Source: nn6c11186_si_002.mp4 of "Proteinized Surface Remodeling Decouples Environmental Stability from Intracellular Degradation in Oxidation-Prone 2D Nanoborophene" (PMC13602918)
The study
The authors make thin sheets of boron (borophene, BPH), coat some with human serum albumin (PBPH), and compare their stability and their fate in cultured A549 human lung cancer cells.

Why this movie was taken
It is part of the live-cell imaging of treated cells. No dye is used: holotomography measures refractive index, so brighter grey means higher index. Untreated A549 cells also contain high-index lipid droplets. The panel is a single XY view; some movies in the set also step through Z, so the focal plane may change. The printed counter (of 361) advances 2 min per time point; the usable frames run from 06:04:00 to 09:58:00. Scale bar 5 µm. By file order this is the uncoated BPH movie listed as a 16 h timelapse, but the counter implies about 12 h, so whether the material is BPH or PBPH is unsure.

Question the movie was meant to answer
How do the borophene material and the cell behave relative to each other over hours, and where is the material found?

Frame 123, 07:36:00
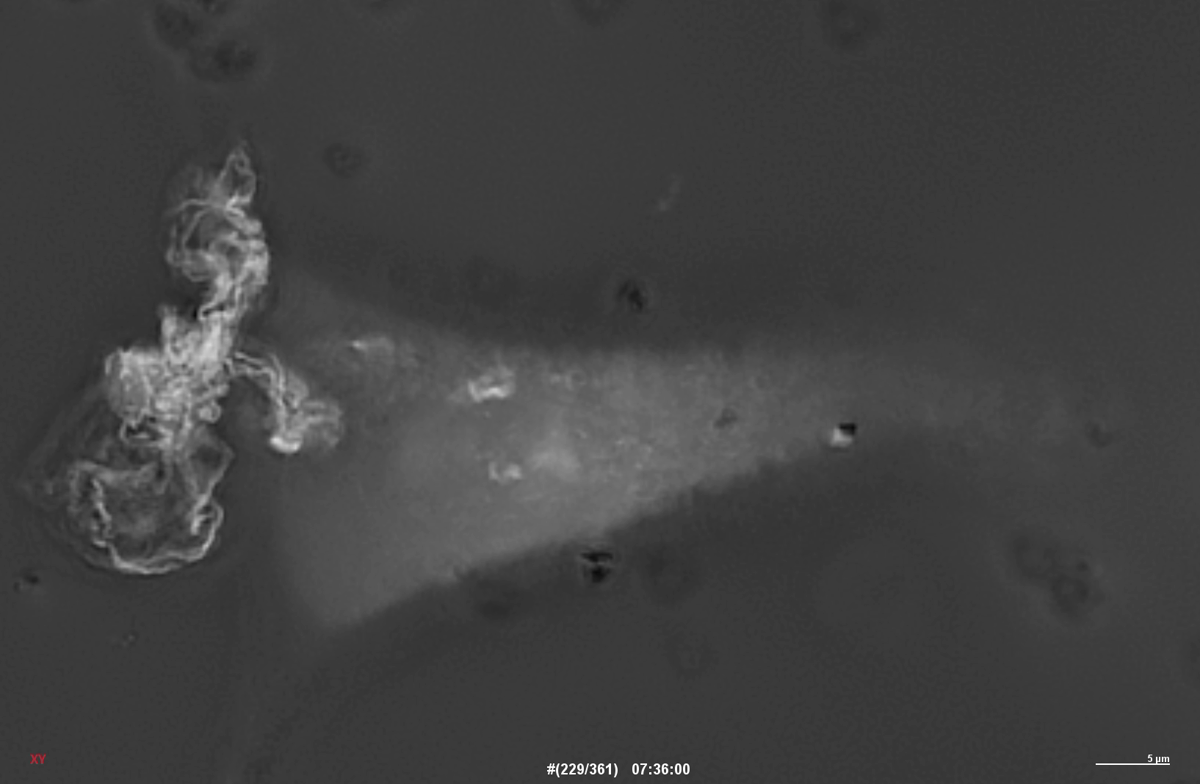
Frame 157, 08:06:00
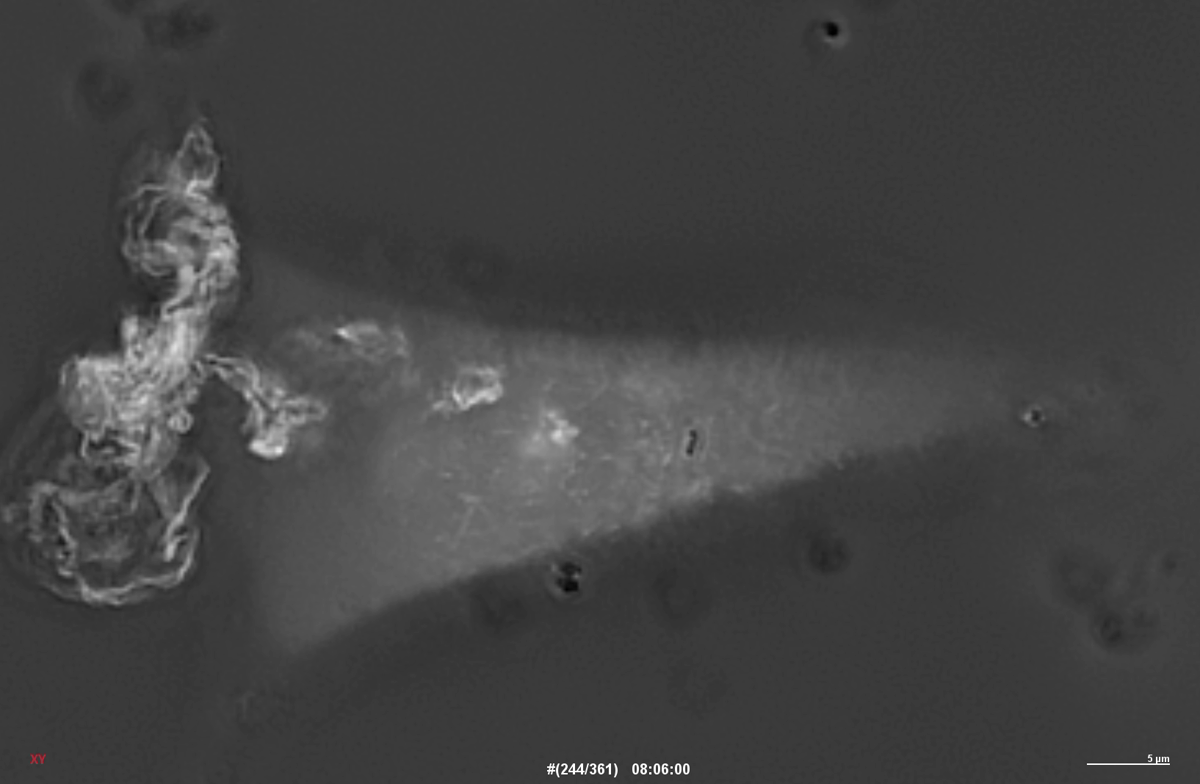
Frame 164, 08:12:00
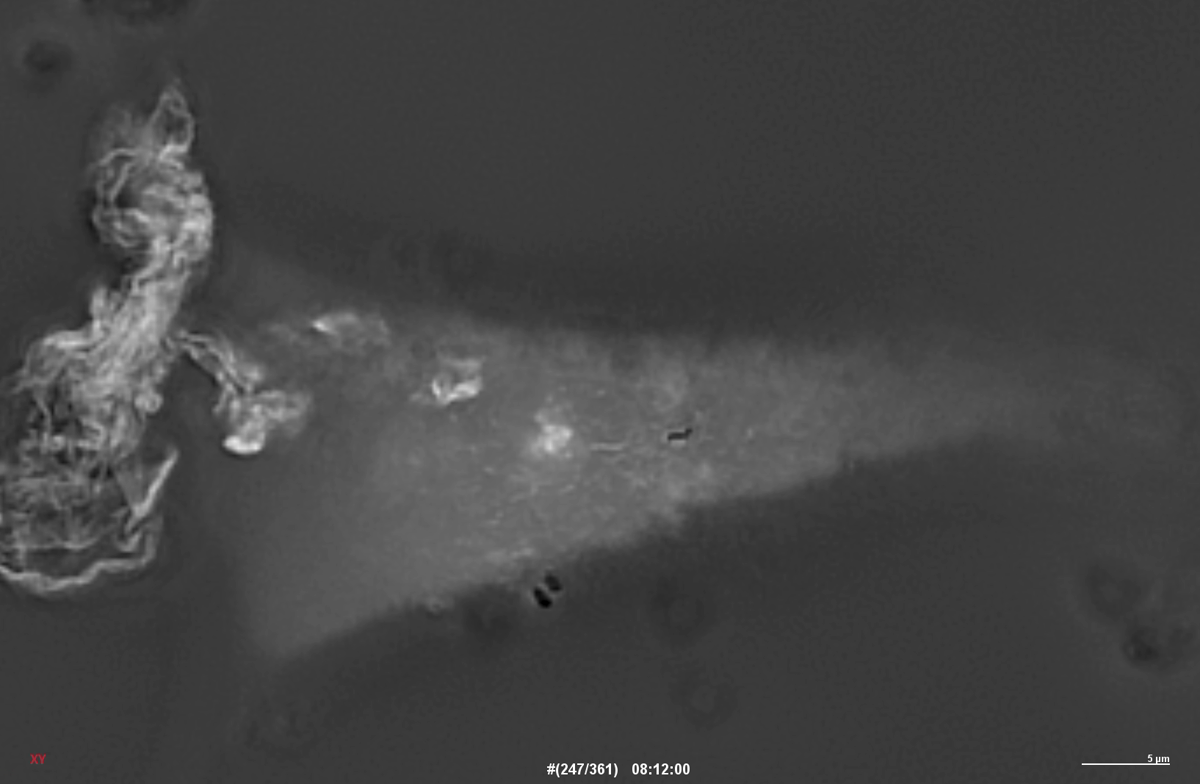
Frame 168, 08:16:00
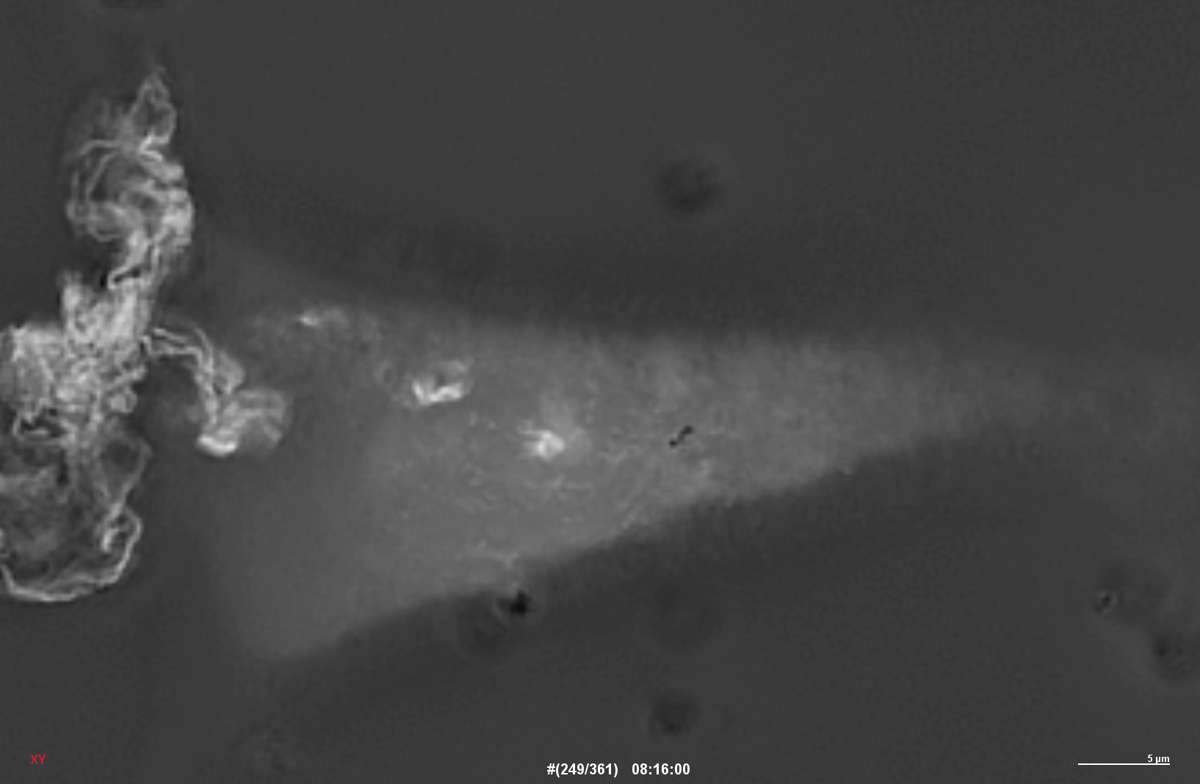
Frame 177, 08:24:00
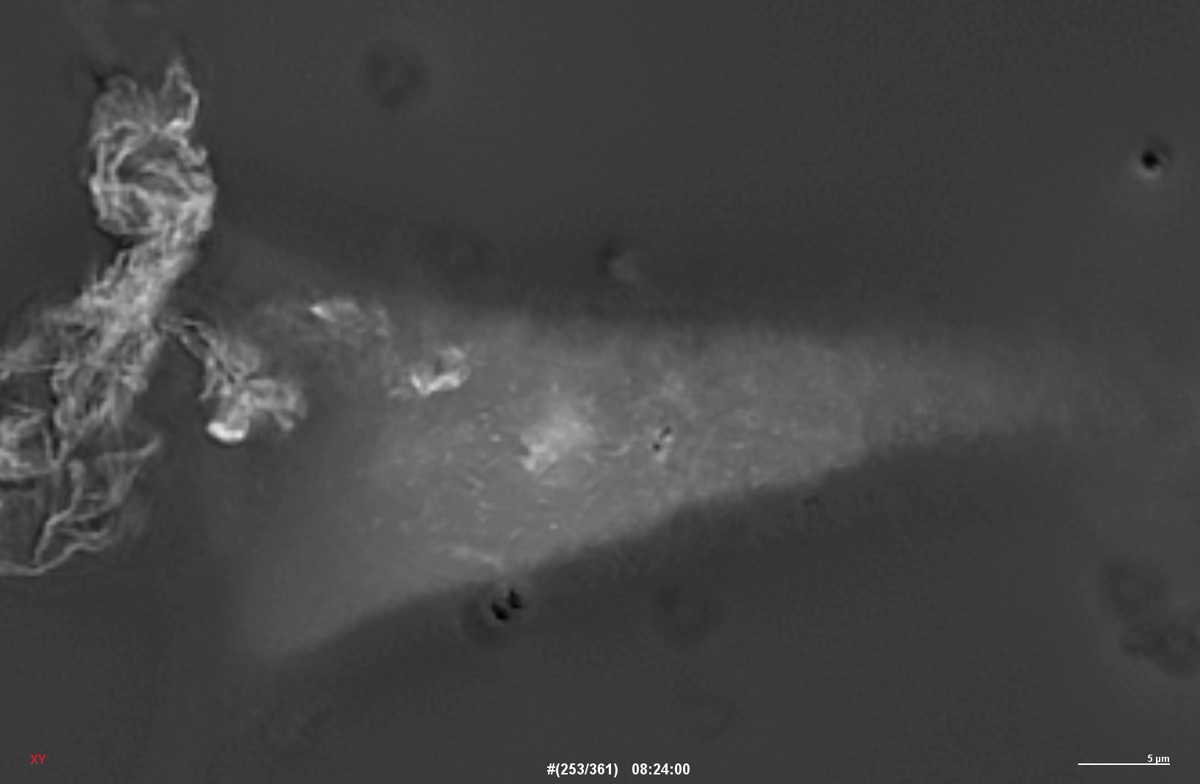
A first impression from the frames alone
Surface markers at different positions converge on the rear, although each looked stalled in short intervals. Between 07:36 and 09:58 the scale bar lengthens from about 30 to 38 panel pixels. After I allow for that zoom about the image centre, the dark speck over the arm has gone roughly 7-8 µm rearward, the lower-flank speck about 6 µm and the dorsal island about 3 µm. The bridge foot has moved about 1-2 µm forward. These are contact-sheet estimates with 1-2 µm error. The step-by-step notes called much of this time a stall, so the net drift of about 0.05 µm/min was missed. Movement that is larger toward the front and near zero or reversed at the foot is what a compressive, convergent cortical flow would give. The foot would sit near the sink, while the blurred nuclear glow stays forward or creeps forward. In other cells, cross-linked surface material is carried rearward and gathered (capping), so the cell may be sweeping adhered sheets toward the rear mass without engulfing them. That link is inference.

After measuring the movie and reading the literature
One flake parks mid-cell; another slides and returns
On one lung cancer cell, a dark flake travelled back along the front arm and stopped near the nucleus, while a second flake slid backwards in one half-hour burst and later came forward again, so the flakes were not all being swept to the cell's rear.

Three things could not be tested: what drives the motion, whether the flakes are outside or inside the cell, and whether another cell does the same. There is no actin label, inhibitor or depth measurement, and three movies of other cells were only viewed, not tracked. Everything below is one cell.

A cell's cortex is pulled inward from its front, and objects stuck outside can ride along. The first reader saw flakes on an A549 cell end up further back and proposed that all were being swept to a rear mass.

The distances are mostly right. With the 1.24-fold zoom removed, rings on the glass stay within 0.5 µm. By 09:58, three of four markers are rearward: the dark speck by 7.5 µm, the flank speck by 6.0 and the island by 2.6. The bridge foot wanders within about 1 µm forward without a trend.

The shared drift is not supported. The dark speck was already moving at 0.19 µm/min before the chosen window and slowed to about 0.02. The flank speck barely moved during the start of the window, slid at 0.20 µm/min for half an hour, then stopped. Its stall was real. The island moves sideways as much as backwards, and the dark speck itself drifts about 3 µm toward the lower edge.

A second movie, si_003, shows the same cell to 12:00. After correcting zoom and pan, the dark speck stays at mid-cell while the flank speck returns 6.6 µm forward, to its starting x and about 4 µm from the dark speck. Thus one of three markers followed to the end has no net rearward movement. Both specks lie about 20 µm ahead of where the foot was last tracked. The reversal has weaknesses: the tracker is faint around 10:00, jumps once, crosses a focus change and has a blob beside it. A first version of this extension was wrong and was redone.

For the dark speck alone, slow surface transport toward the nucleus is the leading reading, at about even odds. It is known for beads on fibroblasts, where flow slows behind the lamellipodium, and for virus on HeLa protrusions, though both are faster. Reshaping of the cell body and edge is the main rival and likely explains the flank speck. With one particle, slowing with place and slowing with time look the same.

The source text, captions and supplement passages read do not mention this motion. The images of Figures 8 and 9 could not be opened. This is a modest instance of a known behaviour; sweeping to the rear is not supported.

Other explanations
1. Cell-body and edge reshaping carries the markers. For: the flank speck hugs the edge; burst and reversal are not shared; sideways drifts; nuclear glow creeps forward by eye. Against: the dark speck's long run rearward while the glow goes forward. Probability 0.27; likely for the flank speck.
2. Intracellular transport of an engulfed flake. For: ends over or near the nuclear region; depth unknown. Against: looks like free dark flakes in the medium and changes orientation between frames. Probability 0.12.
3. One compressive flow with its sink at the rear foot (first reader). For: 3 of 4 markers net rearward by 09:58. Against: foot has no steady trend; dark speck parks about 20 µm ahead of it; flank speck reverses fully. Probability 0.05.
4. Zoom, drift or focus artefact producing the movements. Against: fixed rings. Probability 0.02 for the dark speck; somewhat higher for details of the flank track across focus changes.

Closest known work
Nearest: PMC5299216 (opened, passages). Beads bound near the edge of Swiss 3T3 lamellipodia are carried on the surface toward the nucleus, with flow slowing in the lamellum. Same: inward carriage and slowing. Differs: placed beads, faster, inhibitors used. Left as new: only the material and cell type, a slower and longer run, and a flank flake that reverses, in one cell.
PMC2518865 (opened, passages): HPV-16 rides outside HeLa protrusions to the cell body at 2.2 µm/min with actin retrograde flow. Same: external cargo brought inward. Differs: virus, filopodia, faster.
PMC12849310 (not opened; search opening only): detached Dictyostelium show cortical flow without movement of surface particles.
PMC12123884 (not opened; search opening only): graphene oxide uptake in cell lines including A549; the opening seen does not mention surface flow.

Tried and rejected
Whole-image fits across time points were dominated by the bright sheets and gave a total zoom of about 1.23 against 1.24 from the bar. The first extension into si_003 was wrong: it pans vertically by about 130 px and a 'fixed' ring was the printed counter; redone with a ring tracked per frame and the overlay masked. Kymographs of surface texture gave no usable flow field. One velocity field for all markers was rejected. Automatic tracking of the rear material lost correlation (0.30) and was not used.

